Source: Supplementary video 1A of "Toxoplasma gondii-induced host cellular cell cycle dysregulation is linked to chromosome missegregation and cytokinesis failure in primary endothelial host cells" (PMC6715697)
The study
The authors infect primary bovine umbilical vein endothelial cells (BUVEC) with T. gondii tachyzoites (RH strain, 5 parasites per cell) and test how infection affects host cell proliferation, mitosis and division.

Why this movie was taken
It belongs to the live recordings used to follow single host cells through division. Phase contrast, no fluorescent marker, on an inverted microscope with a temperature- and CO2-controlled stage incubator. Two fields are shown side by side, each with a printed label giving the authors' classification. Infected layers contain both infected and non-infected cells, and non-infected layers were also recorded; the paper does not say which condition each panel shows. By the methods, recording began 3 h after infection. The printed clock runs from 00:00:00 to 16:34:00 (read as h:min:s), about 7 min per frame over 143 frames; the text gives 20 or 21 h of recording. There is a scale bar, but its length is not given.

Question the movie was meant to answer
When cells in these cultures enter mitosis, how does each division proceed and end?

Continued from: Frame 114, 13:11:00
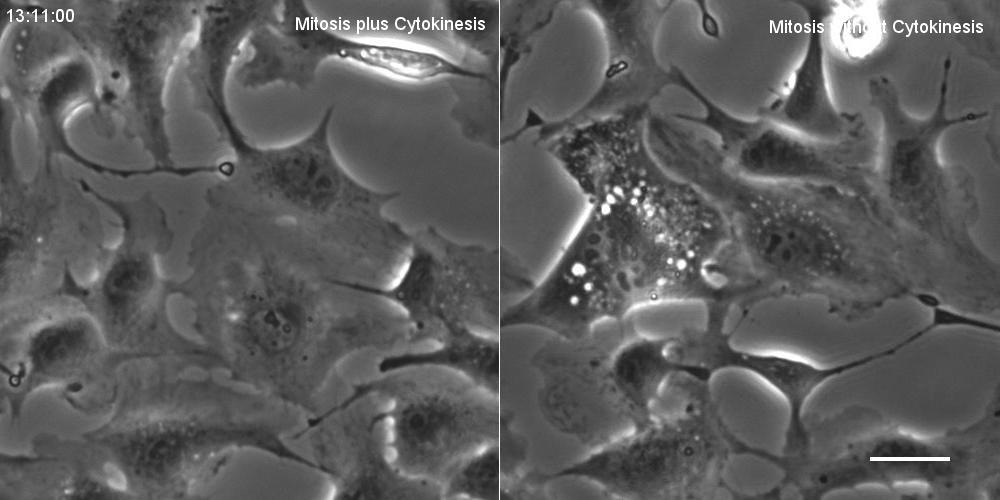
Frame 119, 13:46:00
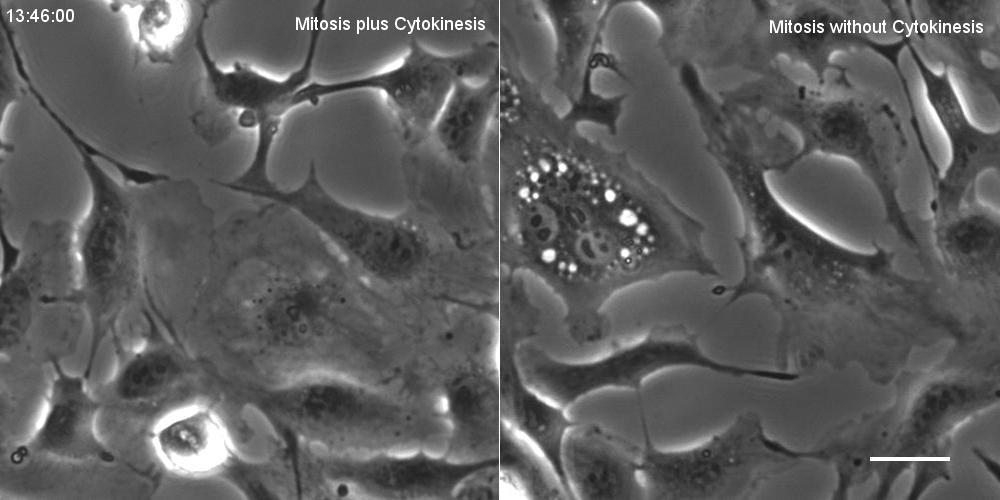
In the field labelled as lacking cytokinesis, another endothelial cell rounds, furrows and divides. Below the vesicle-bearing cell, it draws in by 13:18 and becomes a refractile lens by 13:25, keeping one long process. By 13:32 it has two abutting refractile lobes, each with a dark centre, so chromosome separation and most furrowing fit within seven minutes. At 13:39 a flattening wedge and an elongated sister with the retained process lie apart across a bright gap, and by 13:46 both have spread and meet at a small junction. The cell above has flattened by 13:25, partly out of view, so its outcome is hidden by the edge.

The vesicle-bearing cell spreads thinner, clearing its nuclear region. Two nuclei, each with pale nucleoplasm and nucleoli, are distinct. Between them lies a dark-rimmed, lens-shaped body, clearly smaller than either nucleus, with a bright core. It could be a small third nucleus, but an inclusion, folded membrane or parasite vacuole would also fit, so I still count the cell as binucleate.

In the other field, a cell thickens at 13:32 and is a sphere with retraction fibres by 13:39. Its dark central mass at 13:46 favours mitosis, without a furrow yet. At the edge, a cell flat at 13:25 is a large sphere at 13:32 and lumpy with a second body beside it at 13:46, so it is probably dividing too.

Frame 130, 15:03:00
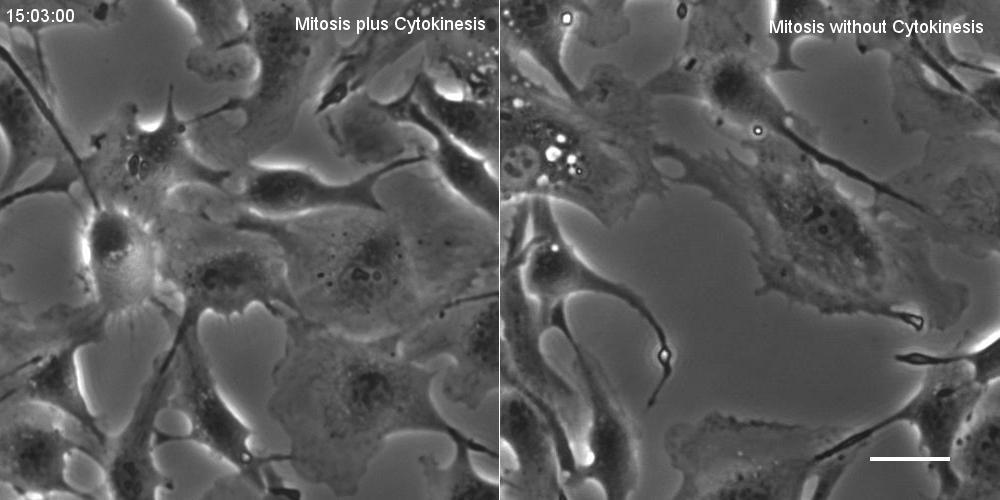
In the field labelled as completing cytokinesis, the sphere was mitotic and divides. At 13:53 it is two lobes pinched by a deep furrow, each with a dark centre. By 14:00 two flattening bodies touch at one point, and by 14:14 they are spread. The edge cell has become two spread bodies divided by a bright line by 14:00, probably its daughters. A spread cell above keeps a nucleolus-bearing nucleus at 14:49, then by 15:03 draws into a thick, refractile body fringed by retraction fibres. This fits mitotic rounding within 14 minutes, but its off-centre dark nucleus and attached margin also allow simple contraction. Another cell thickens at 14:14 to 14:35 and flattens without an evident furrow, favouring contraction.

In the other field, the daughters of the 13:32 division crawl apart but stay joined. A short strand with a dark bead spans them at 14:00. It lengthens into a thin, beaded thread as they separate, is still intact at 14:56, and has parted by 15:03, leaving a refractile bead on one process and a shortened process opposite. This is probably their intercellular bridge, cut 84 to 91 minutes after the furrow, with traction stretching it meanwhile. The vesicle-bearing binucleate cell slides partly out of view, its nucleoli still visible, so it remains in interphase.

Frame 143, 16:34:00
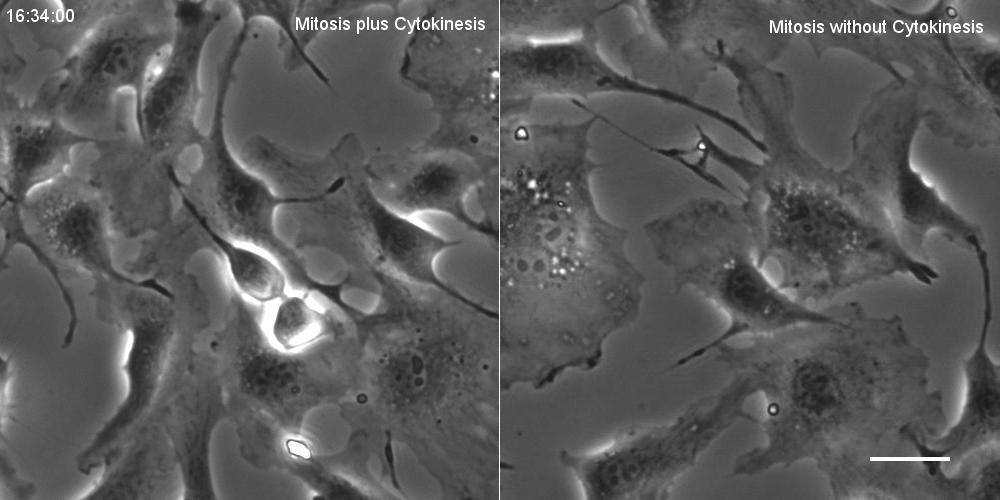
In the field labelled as completing cytokinesis, two endothelial cells go through mitosis. The drawn-in cell of 15:03 was rounding, not merely contracting: it is a sphere around a dark central mass at 15:10 and 15:17, and two lobes by 15:24. At 15:31 two close bodies, each with a dark nucleus-like centre, are its daughters, parted by a bright line and flat by 15:52. A second cell, spread at 16:06, is a refractile teardrop with one central mass at 16:20 and 16:27, and two lobes joined at a narrow neck by 16:34. Chromosome separation and most furrowing therefore fit within seven minutes, with one lobe still carrying the retained tail; abscission is not shown.

In the other field, an edge cell also divides. It is a refractile sphere around a dark mass at 15:45 and 15:52, then two lobes parted by a furrow at 15:59. Two dark daughters are flattening by 16:06, and the strand between them lengthens, with a swelling that is probably the midbody. It is still intact at 16:34, at least 35 minutes after furrowing. The binucleate cell spreads broadly, still in interphase. At the recording's end, I have traced no furrow regression, so its two nuclei probably predate the movie.

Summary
Primary endothelial cells alternate between crawling, adherent interphase and brief, rounded mitosis. Mitotic entry loosens adhesions and stiffens the cortex, the spindle separates chromosomes, and an actomyosin ring divides the cytoplasm before daughters respread.

In the field labelled as completing cytokinesis, cells furrowed or became two at about 01:45, 04:26, 06:25, 08:10, 13:53 and 15:24, and another was deeply furrowed at 16:34. The first was flat at 01:10, a sphere at 01:24 and two flattened daughters at 01:52; their linking strand parted by 03:02.

In the other field, a cell already rounded at 00:00 became two by 00:28, and others furrowed or became two at 06:46, 08:38, 08:59, 11:26, 12:36, 13:32 and 15:59. A cell binucleate from the start gathered vesicles, crawled and contracted without a mitosis.

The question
Partly. Successful division is clear in both fields: a flat cell drew in and rounded, then furrowed about 7 to 30 minutes after first becoming refractile, one mass becoming two lobes often within 7, and daughters flattened soon after. Some endings are crowded or at an edge.

Mitosis ending without cytokinesis is not demonstrated. Under the "without" label I traced at least eight cells to a furrow or two bodies and no furrow regression. The binucleate cell fits an earlier failure that I did not see, so the label may refer to that outcome. In a companion recording (video 1B) a very large cell behaves differently: it stays spherical from 01:31 to 01:59, becomes lobed rather than cleanly bipolar, and respreads mostly as one broad cell. *Toxoplasma* raises the share of binucleate cells in human and bovine cultures [PMC10996137]. Here infection status is unknown and parasites are unidentifiable, so the movie cannot tie either outcome to the parasite.

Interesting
First, the binucleate cell accumulated bright vesicles from about 05:50 and stayed in interphase while neighbours divided. Failed cytokinesis can activate p53 through extra centrosomes [PMC5287111] or the Hippo pathway [PMC5349991], though arrest is not universal [PMC554097]; it may also be senescent or stressed. Persistence is fairly certain, arrest is not: 16.5 hours may be shorter than its cycle. EdU, p21 and senescence staining, with lipid and lysosome dyes and a parasite marker, would test this.

Second, some cells kept a tail or corner processes through mitosis, and one daughter probably respread into its tail (12:22–12:36; also 11:19–11:26, 13:25–13:39 and 16:34). Residual adhesions could preserve polarity and make daughters unequal. I am moderately confident. Integrin and actin reporters, or micropatterned substrates, could test it.

Third, cytokinesis had a fast and a slow part. Furrowing took minutes, but three pairs stayed joined by a thinning, beaded strand that parted about 70 to 90 minutes later (01:45 to 03:02, 11:26 to 12:43, 13:32 to 15:03). These are probably intercellular bridges awaiting abscission, perhaps helped by traction. I am fairly confident of the lineage and less so that parting equals membrane scission, which may come earlier. Tubulin and CEP55 or CHMP4B reporters would distinguish them.

